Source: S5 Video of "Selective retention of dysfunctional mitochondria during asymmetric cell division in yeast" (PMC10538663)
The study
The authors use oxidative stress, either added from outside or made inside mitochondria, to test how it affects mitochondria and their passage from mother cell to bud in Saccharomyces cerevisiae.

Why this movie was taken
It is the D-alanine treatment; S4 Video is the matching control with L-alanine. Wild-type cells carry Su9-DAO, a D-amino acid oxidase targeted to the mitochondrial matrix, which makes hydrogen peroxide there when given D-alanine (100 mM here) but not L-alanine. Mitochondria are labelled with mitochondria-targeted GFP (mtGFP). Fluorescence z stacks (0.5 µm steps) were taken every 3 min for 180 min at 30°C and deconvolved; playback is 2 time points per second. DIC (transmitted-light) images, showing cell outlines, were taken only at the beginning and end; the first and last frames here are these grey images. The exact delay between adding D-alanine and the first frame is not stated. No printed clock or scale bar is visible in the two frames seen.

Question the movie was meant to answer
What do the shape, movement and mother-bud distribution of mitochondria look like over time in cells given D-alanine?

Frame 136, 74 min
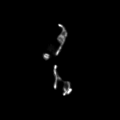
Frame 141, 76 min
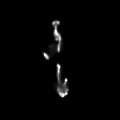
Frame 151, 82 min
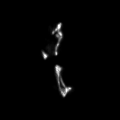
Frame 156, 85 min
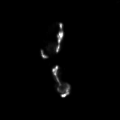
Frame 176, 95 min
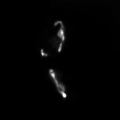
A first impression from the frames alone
A detached mitochondrion stays apart from the mother's network for about 114 min while remaining flexible. Seen: from 66 to 180 min (stack time) the piece bends, stretches, rounds and pivots but never visibly rejoins. Over the same period the mother's main network and the daughter's network repeatedly part and reconnect. At 84 min it stretches toward the neck and recoils without fusing. Known: yeast inner-membrane fusion fails when membrane potential is lost (PMC3500310). Inference: this unit may be selectively unable to fuse, possibly after matrix peroxide damage, or it may be competent but tethered out of reach. It also persists, so no removal by mitophagy is evident.

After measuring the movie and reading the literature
A mitochondrial piece stranded beyond its network's reach
In one stressed yeast mother cell a piece of mitochondrion looks separate for nearly two hours, but the same corner appeared joined to the main network just before and the two then hardly ever met, so the movie cannot show whether the piece lost its ability to fuse.

The test this idea needs, whether matrix content mixes when the piece meets the network, cannot be run on a one-colour movie. What can be read is how often they met, and that is almost never.

In one D-alanine mother cell, a short mitochondrion lies in a corner beside the neck. From 66 to 180 min it is separate in projection in 38 of 39 stacks. The exception, 72 min, has the tips under 3 px apart, with bridging light at the upper edge of what blur gives. The measure finds joining where it is visible: in this cell at 54-63 min, and in S1 when a detached piece rejoins after about 11 min.

The finding misses the prior history. The corner arm was part of the bud-directed tubule at 39 min, separate at 42-48, continuous with the mother's network in all four stacks at 54-63 min, and separate again at 66. Unless that is overlap in z, mitochondria at this corner could fuse minutes earlier. Afterwards only 1 of 39 stacks has a gap below 5 px at the main threshold; after 90 min gaps are mostly over 9 px. The 84 min stretch is real but stayed about 6 px short. Not fusing with something hardly touched says little about competence.

Some measurements go against this reading. At a lower threshold gaps shrink to 4-6 px at 66, 75, 120 and 126 min. The mother's main network and the daughter do show apparent re-joinings while the piece stays apart, and the daughter's continue after 126 min, which also argues against a complete cell-wide block. A 6 px excursion at 132-135 min argues against tight anchoring.

Shape change is clear early and small late; the paper says directed movement ceases 2-3 h after D-alanine. The piece kept 16-23% of the mother's signal, so no loss is seen. Mother and daughter never rejoined after 54 min. The L-alanine movie gives no usable lifetime comparison: its candidate split is masked by vacuole haze.

The source paper, the nearest opened, reports population fragmentation, fusion block and retention. What remains is one piece in one cell, best read as fission followed by stranding; cause and anchoring are inferred. Photoactivated matrix GFP, scored only at contacts in many cells, would decide.

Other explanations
1) Fusion block shared by all mitochondria (may add to the best explanation; about 35%). For: D-alanine cuts zygote fusion to about 20% and TMRM signal is lost at 3 h. Against: in this cell the daughter shows 4-5 apparent re-joinings at 66-123 min and 2-5 at 126-180, though projection counts depend on threshold.
2) Selective fusion failure of this one piece (about 5%). For: it stays apart while other parts appear to re-join; possible unfused contact at 72 min. Against: 1 near-contact in 39 stacks; apparent joining at the same corner at 54-63 min. Needed test, mixing or potential, cannot be run.
3) Hidden thin or out-of-plane connection (about 10%). For: compressed 8-bit projection; 72 min ambiguous. Against: 38 of 39 stacks at bottleneck <=17.
4) The 54-63 min joining is z-overlap (about 20%); no z data to test it. Fusion after 66 min would still be untested.
5) Repeats, splicing, drift: rejected; 61 distinct stacks, and the 132-135 min excursion is mainly the piece's own.

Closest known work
PMC10538663 (source, opened) is nearest: same strain and treatment, reporting fragmentation, fusion block, immobility and mother retention in populations. Left as new: only the time course of one piece in one cell. PMC3500310 (opened): valinomycin inhibits yeast inner-membrane fusion in zygotes, so the finding's citation holds; no single piece followed, and potential is not measured in S5. PMC5766657 (opened): review, Num1 cortical anchoring in mothers; no stressed detached piece in the passages read. PMC4742906 (abstract only): Mfb1 anchors high-functioning mitochondria at the mother tip distal to the bud; this piece is near the neck.

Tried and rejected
Fixed-box raw thresholds lost the piece at 132-135 min; repeated with tophat masks and nearest-component tracking. Threshold 60 split the piece itself at 84, 102 and 117 min and gave false small gaps. An S4 'separate for 36 min' comparison was dropped after the bottleneck check. The S4 bottleneck at 132-141 min and the 36 min value in S5 use dim seeds and are not used. S1's bottleneck at 7 and 24 min is low because the seeds then lie on other structures or dim signal. Pixel size not found in passages read; distances are in pixels. S6-S9 not opened: dnm1 fzo1 strains cannot test fusion.

